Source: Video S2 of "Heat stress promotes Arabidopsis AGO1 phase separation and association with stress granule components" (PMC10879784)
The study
The authors use confocal imaging of Arabidopsis root tip cells, with proteomics and RNA sequencing, to ask where AGO1 is located in the cell at normal temperature and at 37°C, and whether its activity in RNA silencing changes.

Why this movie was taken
Before comparing AGO1 with other RNA-protein compartments, the authors checked their markers in living seedlings. This line carries two: DCP1-YFP, a marker of P-bodies (which contain RNA decapping enzymes and exonucleases), and tagRFP-PAB2 (also written tRFP-PABP2), a marker used for stress granules. Here the root tip cells are not heat-stressed; a companion movie shows the same line under heat stress. Single confocal slice, one merged panel, 6 time points 10 s apart (the file repeats frames). Colours are not stated in the caption; green is presumably DCP1-YFP and magenta tagRFP-PAB2. No clock is printed. Scale bar 10 µm.

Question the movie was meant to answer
In unstressed root tip cells, how is each marker distributed, and how do any labelled structures behave over this interval?

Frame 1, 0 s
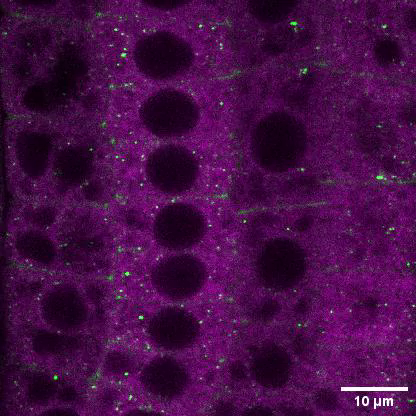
These are living root tip cells, stacked in files and not heat-stressed, so presumably translating normally. PAB2 binds the poly(A) tails of mRNAs and so follows much of the cytoplasmic mRNA pool. DCP1 is a cofactor of the decapping enzyme that removes the mRNA 5′ cap, exposing transcripts to exonucleases. Part of the DCP1 pool condenses with its partners into P-bodies, which in other work exist without stress and exchange components with the cytosol. Stress granules, by contrast, normally assemble when translation initiation stalls and untranslated mRNAs with PAB2 coalesce, as in heat. The movie asks whether the two markers are distinct at baseline, and how stable or mobile any bodies are.

At this moment PAB2 is mostly dispersed through the cytoplasm, as expected if most mRNA is not held in granules. It is largely excluded from the large round nuclei, one per cell along the central file, and from smaller, irregular spaces that are probably vacuoles. DCP1 already forms many submicron puncta, presumably P-bodies, scattered through the cytoplasm and beside nuclei. DCP1 also lines the cross-walls between stacked neighbours. This fits the apical or basal plasma-membrane pool of DCP1 reported in root meristem cells, which other core P-body proteins did not share in the same way (PMC10152145). Some puncta look whitish, but small DCP1 bodies can look that way simply because the video file blurs colour, so this is not evidence that they hold PAB2. A single frame says nothing yet about movement.

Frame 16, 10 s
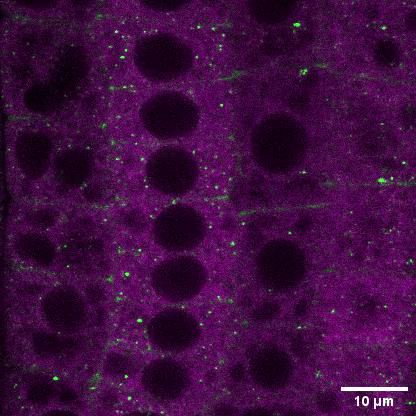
Most DCP1 bodies last through these 10 s and stay nearly in place. About nine in ten of the brighter ones, including those beside the central-file nuclei and near cross-walls in the outer cells, are found again within about half a micrometre. The whole tissue drifts by about 0.2 µm; relative to it, a typical body moves less than 0.2 µm. The bodies are therefore slow, perhaps held back by crowded cytoplasm or by tethering, though a single step cannot show confinement.

Fainter puncta are lost slightly more often, and some DCP1 sites brighten, including one at the boundary between the central file and the neighbouring cell file. Bodies probably moved through the thin optical slice, by diffusion or along actin, to which DCP1 links plant P-bodies through myosin XI (PMC8153422); assembly or dissolution cannot be excluded.

DCP1 at the cross-walls persists, consistent with an anchored cortical pool. PAB2 dims by about a tenth, probably by bleaching, but remains dispersed with no obvious large granules, so there is no sign that bulk mRNA is condensing.

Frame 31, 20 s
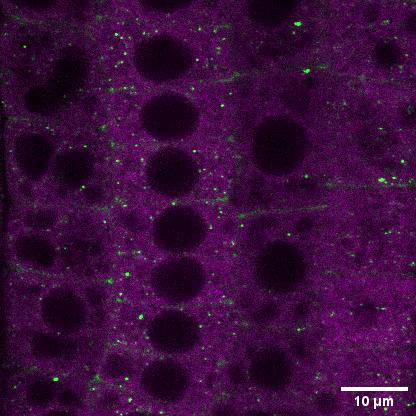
The P-bodies keep their identity but are not rigidly fixed. Nuclei and cross-walls shift together by about 0.2 µm, which is tissue drift, yet a bright body beside a lower central-file nucleus moves roughly half a micrometre the opposite way, or 0.7 µm relative to the tissue. That is movement of its own, small enough to be diffusion in crowded cytoplasm or a short cytoskeletal step; two positions cannot separate these. Below the large nucleus in the file to the right, another body moves about 0.6 µm away from the nuclear edge, after a smaller step the same way before. A body beside an upper cross-wall shifts about 0.3 µm along it and looks more compact, perhaps from a change in focus or orientation.

The small pool still turns over within the slice: the DCP1 site that brightened at 10 s at the edge of the central file has dimmed, while new puncta show in the outer left-hand cells. Movement through focus, assembly and dissolution all remain possible.

Cross-wall DCP1 moves with the walls, supporting cortical anchoring. PAB2 stays dispersed, with no obvious large granules.

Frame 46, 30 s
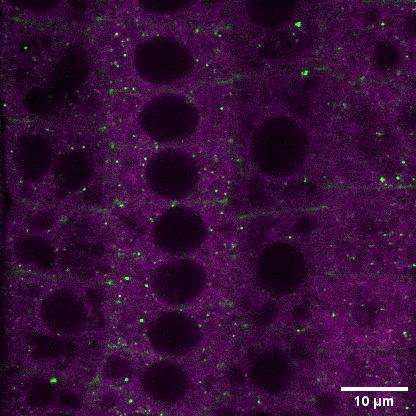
The P-bodies continue to move individually within a cytoplasm that is itself drifting. Nuclei and cross-walls shift together by about 0.2 µm. Of two neighbouring DCP1 sites left of the central-file nuclei, one stays within 0.1 µm of the tissue while the other moves about 0.4 µm relative to it, reversing its small earlier steps. The still one is diffuse and sits where a cross-wall meets the file boundary, so it is probably part of the wall-associated pool, for which corner and edge sites are known (PMC10152145); the moving one behaves like a slowly diffusing or loosely held P-body.

The body below the large nucleus in the right-hand file makes a third step away from it, about 0.4 µm, and is now roughly 1 µm farther out than at the start. This could be slow directed movement, but three steps can also align by chance. The body beside the upper cross-wall looks lobed again, which could be rotation, a focus change or several small bodies resolved together; fusion or splitting is not established.

Bright puncta appear beside central-file nuclei, including one left of a lower nucleus, while one at the upper edge of a nucleus higher in the file is lost. Entry into and exit from the slice remains the simplest explanation.

Cross-wall DCP1 persists. PAB2 stays dispersed without obvious large granules, consistent with no stress-granule response to imaging so far.

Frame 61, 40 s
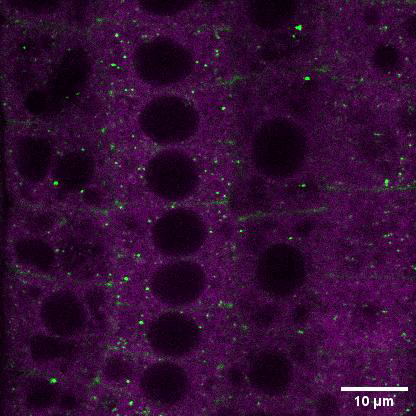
Some P-bodies now take larger steps while others barely move, so mobility differs between bodies within the same tissue. Nuclei and cross-walls drift together by about 0.2 µm. Relative to them, the body beside the upper cross-wall moves about 0.6 µm, mostly away from the wall, and now lies in the cytoplasm clear of it, while the DCP1 line on the wall stays. Any tether to the wall was therefore loose or brief, and the cortical pool seems distinct from this body. A body at a cross-wall in the outer right-hand cells steps about 0.6 µm along the wall and now looks elongated across it. The body below the large right-hand nucleus makes a fourth step outward, also about 0.6 µm. Several bodies beside the central file roughly follow the drift. The outward series looks directed, yet at about 0.04 µm/s on average it is slow, so diffusion is not excluded and an actin-based movement is only a possibility.

The body that left the upper wall is also compact again, so its shape keeps changing; rotation or focus fits as well as merging. A bright DCP1 body appears beside a dark compartment in an outer left-hand cell, probably entering the slice, since assembling one this large within 10 s is less likely. PAB2 remains dispersed.

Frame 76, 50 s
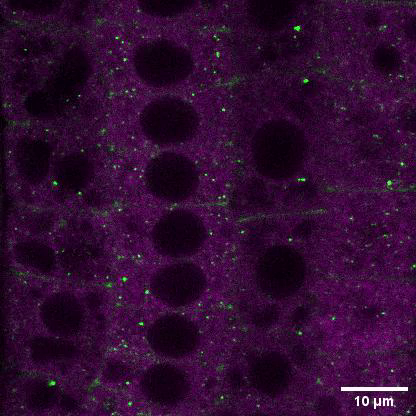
The P-bodies keep moving in separate small steps. The body that left the upper cross-wall moves about 0.3 µm relative to the drifting nuclei, going only about 0.2 µm farther from the wall, so its larger step is not kept up. The body at the outer right-hand cross-wall does continue along the wall in the same direction, by about 0.4 µm, giving about 1 µm in 20 s; slow movement along cortical actin or a drifting cytoplasmic strand could do this, as could chance. Below the large nucleus in the file to the right, the outward series ends: DCP1 signal now lies about 1 µm nearer the nuclear edge, brighter and elongated. Either the body reversed or another entered the slice. Bodies beside the central file mostly follow the tissue.

One small body there loses some DCP1 signal in place and looks whiter. A focus change or noise is as likely as altered composition, because the colour of spots this small is unreliable in the video.

Across the 50 s, these unstressed cells keep DCP1 in persistent, mostly slow P-bodies and an anchored cross-wall pool. PAB2 loses about a third of its signal, most likely to bleaching, but stays dispersed without obvious large granules, consistent with ongoing translation. Limited overlap in small puncta remains possible.

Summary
These unstressed root tip cells keep two visibly different RNA-protein distributions. PAB2, which binds poly(A) tails, stays dispersed through the cytoplasm and largely out of the nuclei from 0 to 50 s, as expected if most mRNA is not condensed; translation itself was not measured. DCP1, the decapping cofactor, is concentrated in submicron bodies, presumably P-bodies, and along cross-walls. From one time point to the next, roughly nine in ten of the brighter bodies are found again nearby, while others come and go, probably through the optical slice.

The tissue drifts almost uniformly by about 1.1 µm over 50 s. Relative to it, bodies typically move 0.2-0.3 µm per 10 s. A few go farther: one near an upper cross-wall moves about 0.6 µm, mostly away from it, between 30 and 40 s while the wall signal stays; one at an outer right-hand cross-wall moves about 1 µm along it from 30 to 50 s; and one below a right-hand nucleus steps outward four times by 40 s, before signal reappears nearer the nucleus. Bodies new beside a lower central nucleus at 30 s and in an outer cell at 40 s persist to the end. The PAB2 signal falls smoothly by about a third. The nuclei keep their size, so bleaching is more likely than focus change, and this is not evidence of mRNA loss.

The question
The movie answers the question partly. It clearly shows a baseline difference: DCP1 is in discrete bodies and at cross-walls, whereas PAB2 is mainly diffuse with no obvious large granules, in every frame from 0 to 50 s. In the heat-stress companion movie of the same line, PAB2 is visibly gathered into many granules, so granules of that kind would have been seen here. It also shows that DCP1 bodies persist and mostly make small, unequal movements, with occasional steps of 0.6 µm or more (20, 40 and 50 s).

It does not settle how they move or whether small bodies assemble and dissolve, because sampling is every 10 s in one plane. Average displacement keeps growing over 50 s, so slow diffusion fits and confinement is not shown. Small or faint PAB2 granules and partial overlap with DCP1 cannot be excluded in a merged panel.

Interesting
1. DCP1 lines transverse walls but forms no comparable continuous line along longitudinal walls, and this pattern persists throughout. Other work in root meristems found DCP1 at apical or basal membranes, not shared by other core P-body proteins, and linked its edge and corner pool to the actin-nucleating SCAR-WAVE complex (PMC10152145). I am fairly sure of the pattern, less of its meaning here. Membrane co-labelling, photobleaching recovery and comparison with DCP2 would test whether this pool is distinct from P-bodies. Latrunculin has already been reported to strengthen edge and corner DCP1, so actin loss may not remove it.

2. Some puncta look whitish, which could suggest P-bodies that retain polyadenylated mRNA with PAB2. Confidence is very low: small DCP1-only spots can turn whitish through colour blurring in the video, and bleed-through is possible. Separate uncompressed channels, single-label controls and poly(A) in situ hybridisation would test it.

3. DCP1 puncta are about three to four times denser per cytoplasmic area in the central file (11-13 per 100 µm²) than in the file just to its right (3-4), which has some large bright bodies instead. Cell type or developmental stage might set P-body number and size. Confidence is moderate for the difference in this slice and low for the cause, since depth and focus differ. Counts from z-stacks, normalised to cytoplasmic volume and identified cell type, would test it.

